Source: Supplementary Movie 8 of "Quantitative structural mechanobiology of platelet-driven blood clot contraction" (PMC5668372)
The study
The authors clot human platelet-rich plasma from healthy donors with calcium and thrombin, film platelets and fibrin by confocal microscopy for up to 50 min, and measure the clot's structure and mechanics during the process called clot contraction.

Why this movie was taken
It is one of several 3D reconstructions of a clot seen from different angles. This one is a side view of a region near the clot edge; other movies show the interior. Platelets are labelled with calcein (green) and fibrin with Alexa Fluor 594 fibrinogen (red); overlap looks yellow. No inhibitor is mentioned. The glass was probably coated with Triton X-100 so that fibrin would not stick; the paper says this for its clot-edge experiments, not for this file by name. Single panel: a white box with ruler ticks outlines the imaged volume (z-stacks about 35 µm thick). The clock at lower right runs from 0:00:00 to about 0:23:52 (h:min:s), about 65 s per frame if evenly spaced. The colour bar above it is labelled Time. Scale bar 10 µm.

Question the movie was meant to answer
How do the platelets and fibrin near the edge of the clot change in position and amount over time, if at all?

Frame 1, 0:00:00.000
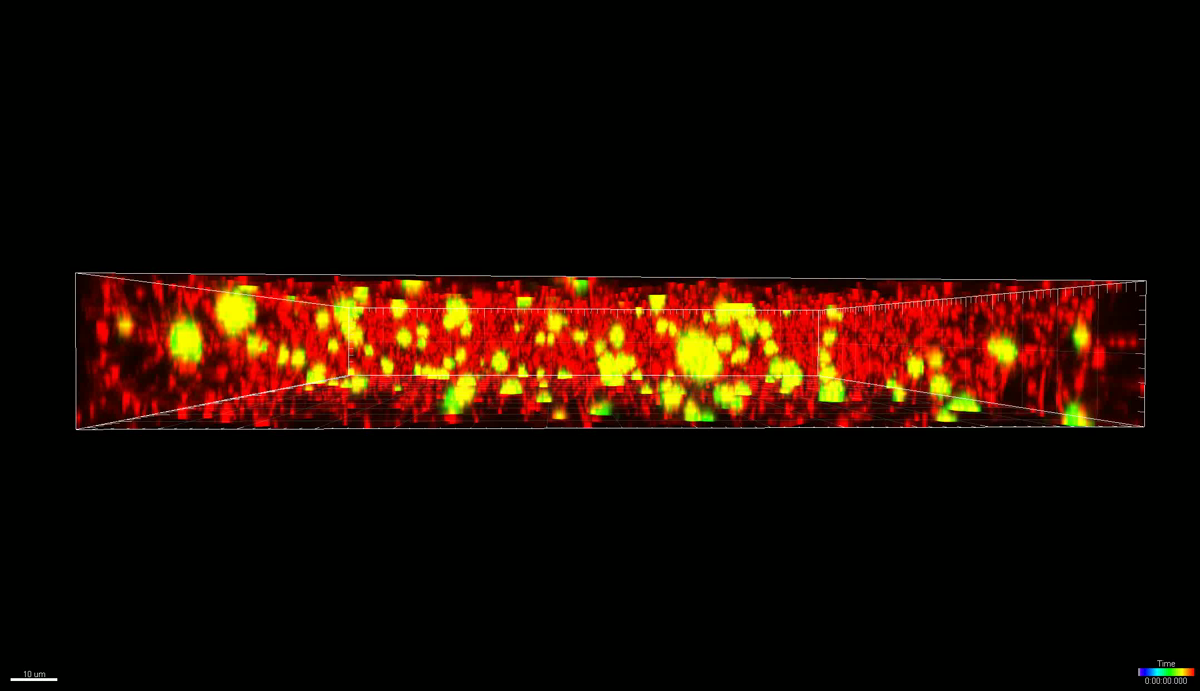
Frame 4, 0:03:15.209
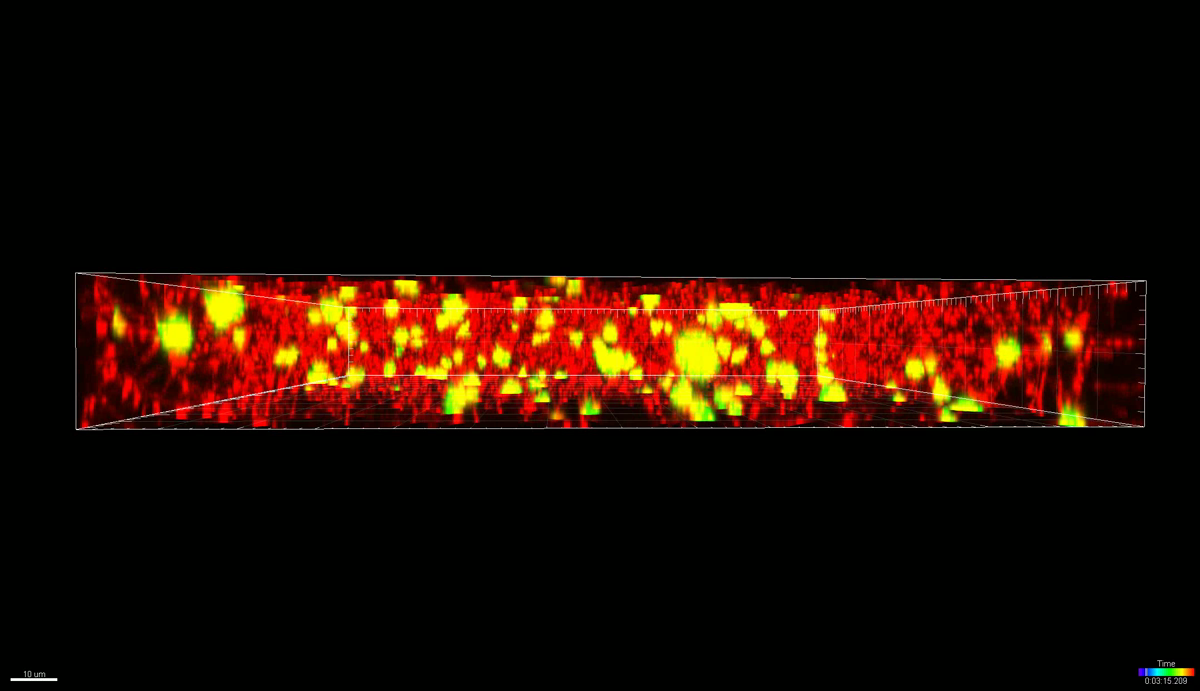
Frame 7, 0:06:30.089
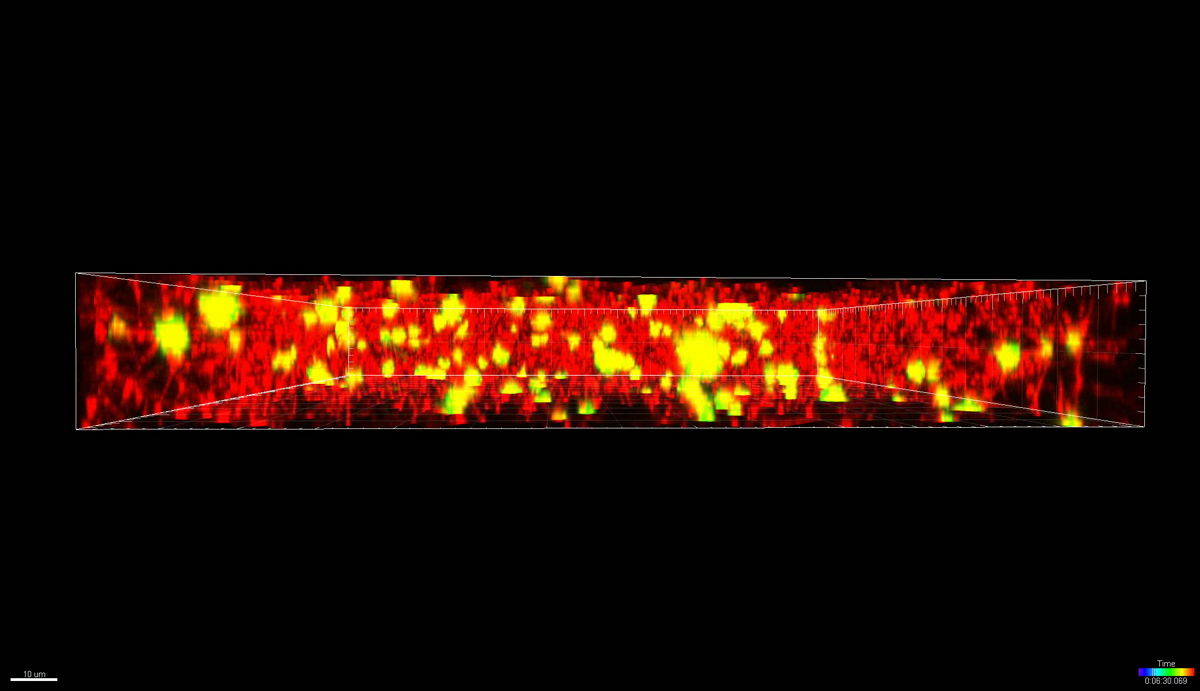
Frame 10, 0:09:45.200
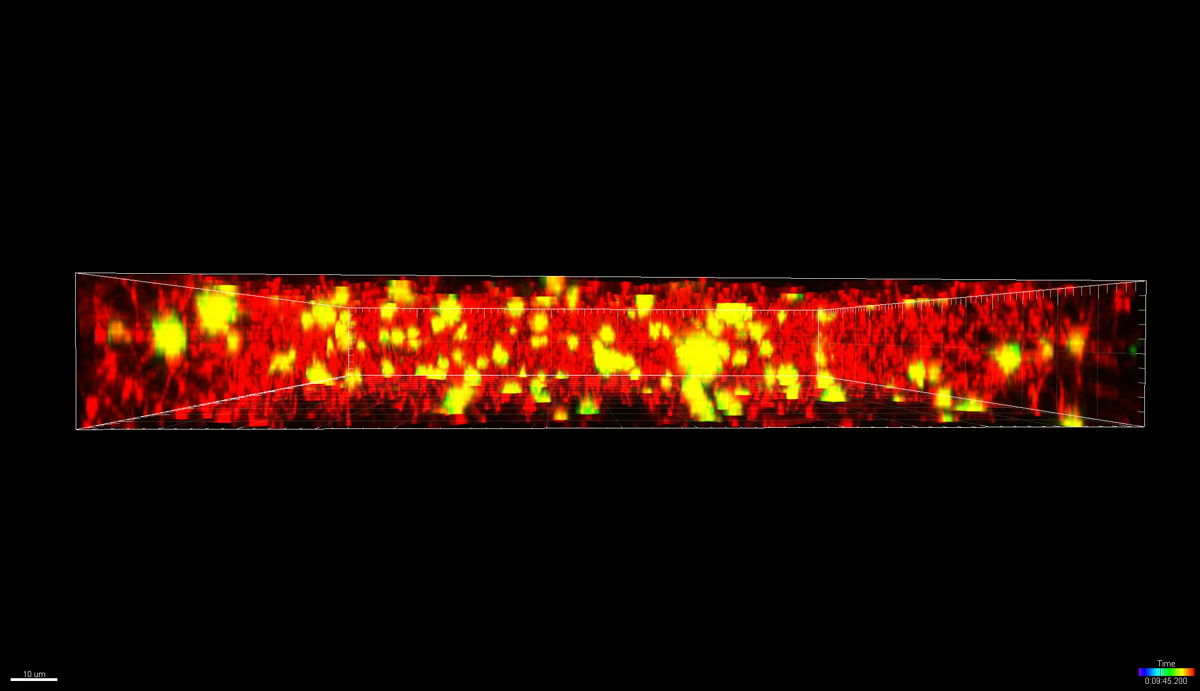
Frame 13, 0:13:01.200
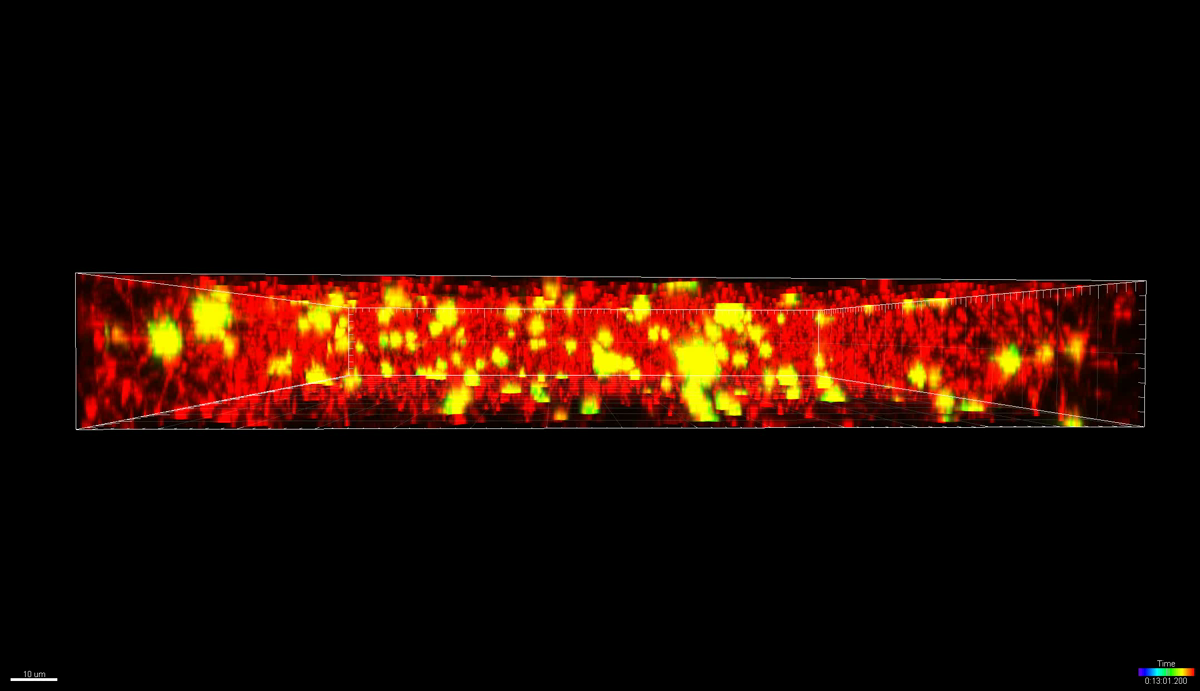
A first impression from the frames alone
Motion follows a three-stage, creep-to-failure pattern: it decelerates, lulls, accelerates, then releases abruptly. Seen: tracked upper platelets slid about 1.2, 0.5 and 0.3 µm in the first three intervals of about 3.25 min. They then slid about 0.5, 0.8–1 and 1–1.5 µm, and 0.5–0.8 µm in the last single minute before the retreat, while the floor stayed nearly fixed. Known: materials under load often show decelerating creep followed by acceleration before rupture. Inference: after the lull, attachments fail progressively and shift load onto the survivors, so the large retreat may be predictable minutes ahead. Rising platelet force, or pull from clot outside the field, could also produce the acceleration.

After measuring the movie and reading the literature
Clot edge slows, pauses, speeds up, lets go
In one contracting clot, 110 of 116 tracked platelets moved faster just before the clot swept out of view than during an earlier pause, while the base moved much less; what causes the speed-up is untested, and it may simply be the approach of the clot's detaching edge.

What decides the cause could not be tested: the clot's edge lies outside this field until the end, and there are no raw stacks, force data or inhibitor movie for this clot. What follows is a motion measured in one clot.

That motion is real. I followed 116 platelets through frames 1-20. 114 were faster in the first three intervals than in the lull, and 110 were faster just before release than in the lull. The faster third went from 0.73 µm/min to about 0.07 at 6-10 min and then 0.83. Layers sorted by height in the side view show the same course. The box is static and late motion is graded with height, so this is not drift.

The base was mostly still, as the first reader said: 14 of 18 near-floor tracks moved 4 px or less in the first ten frames; four moved 2-3 µm, three of them side by side. Later the base crept slowly. Early motion is less coordinated than late motion (coherence 0.4-0.6 against 0.66-0.93), and the upper clot sank fastest at frames 13-16, before the sideways slide peaked.

The proposed cause, progressive contact failure with a predictable end, is not established. Two of 18 near-floor tracks show possible slips, one probably a tracking error; fibrin contacts are not resolved. An exponential fits the rise better than the critical law, and forecasts came too early, by up to about 7 min. The shape resembles protein-gel creep, but that needs a steady load, whereas platelet stress rises.

The second sequence suggests a simpler account. The free edge enters from the right, the clot lifts off progressively, and only platelets near the edge speed up; its early lull is shallow. In the main clot the right side is faster in most of intervals 13-18, which fits an approaching edge, but the difference reverses just before release and is absent in full-track fits. The frame-21 wedge may partly be clot leaving during the scan; scan order is not stated.

The paper plots much of this: speeds in Fig. 6d fall, are low near 12-14 min, then peak near 21 min, which the legend ascribes to the passing edge. The passages read do not describe the lull, graded shear or delayed release. I judge an edge-driven peel most likely (50%) and local creep failure possible (20%). With one clot and one partial repeat, this is a new case of a known kind. A wider field that includes the edge would decide.

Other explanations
1. Creep-to-failure of local glass contacts, the first reader's reading (about 20%). For: shape like protein-gel creep; near-floor motion grows with the upper layer; 2 of 18 near-floor tracks show a step of about 5 px between frames 16 and 18 that could be slips (one later reverses by 3.6 px, which suggests tracker error). Against: the other 16 show no comparable step from frame 10 to 20 beyond gradual creep; exponential growth fits better than 1/(tf-t) (AICc -30.1 against -25.8; free power -26.1; linear -19.6; 11 points, from the 38 selected tracks). Forecasts were too early: 14.7 min predicted at 13.0, 17.1 at 15.2, 18.9 at 17.4, 20.1 at 19.5, against release at about 21-22.8 min. Fibrin contacts are not resolved, so contact loss is untested.
2. Rising platelet force alone (about 15%). For: contractile stress rises in this period and vertical compaction accelerates. Against: in Fig. 4f the rate of stress increase falls after about 12 min while lateral speed rises more than fivefold (different clots).
3. Two processes, early rearrangement then bulk pull (about 10% as a full alternative). For: the coherence change. Against: early and late leftward displacements of the same platelets correlate at 0.65.
4. Artefact (under 5% for frames 1-20). Static box, height-graded motion. The green drop at frame 13 occurs in both sequences, presumably the encoder.

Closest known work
Nearest: PMC5668372 (source; opened). Same preparation; Fig. 6d plots a similar speed course. What is left as new: height-resolved shear over a held base, the lull, and vertical compaction peaking before the slide, in one clot.
PMC10933735 (opened): protein-gel creep with slowing, a rate minimum, 1/(tf-t) acceleration, and tf = tmin/0.56 in the experiments it summarises. Same three-stage shape. Differs: passive gel at constant imposed stress, bulk fracture. Here tmin/tf is about 0.4 with arbitrary time zero (inference), and 1/(tf-t) fitted worse than an exponential.
PMC10449797 (opened by passages): clot-contraction model with faster edge platelets and three density phases; no delayed release from a surface in the passages read.
PMC12520524 (abstract only): fibrin creep-fatigue under cyclic load, no platelet pulling.
PMC5067607, PMC6018151 (abstracts only): boundaries and attachment steer actomyosin gel contraction; no clot.

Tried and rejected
Side-view floor measurement without masking the box: counted white lines as static platelets; replaced by a check. Frame 20->21 tracking: few matches and streaked platelets; near-floor tracks scatter both ways, so not used. Inverse-rate forecast: drifted with the data. Gradient toward the right edge: present in most of intervals 13-18 in unmatched blobs, reversed at 19, absent in full-track fits. The claim in my first version that no near-floor platelet jumped was too strong: 2 of 18 tracks have possible steps. First cropped view was blank.

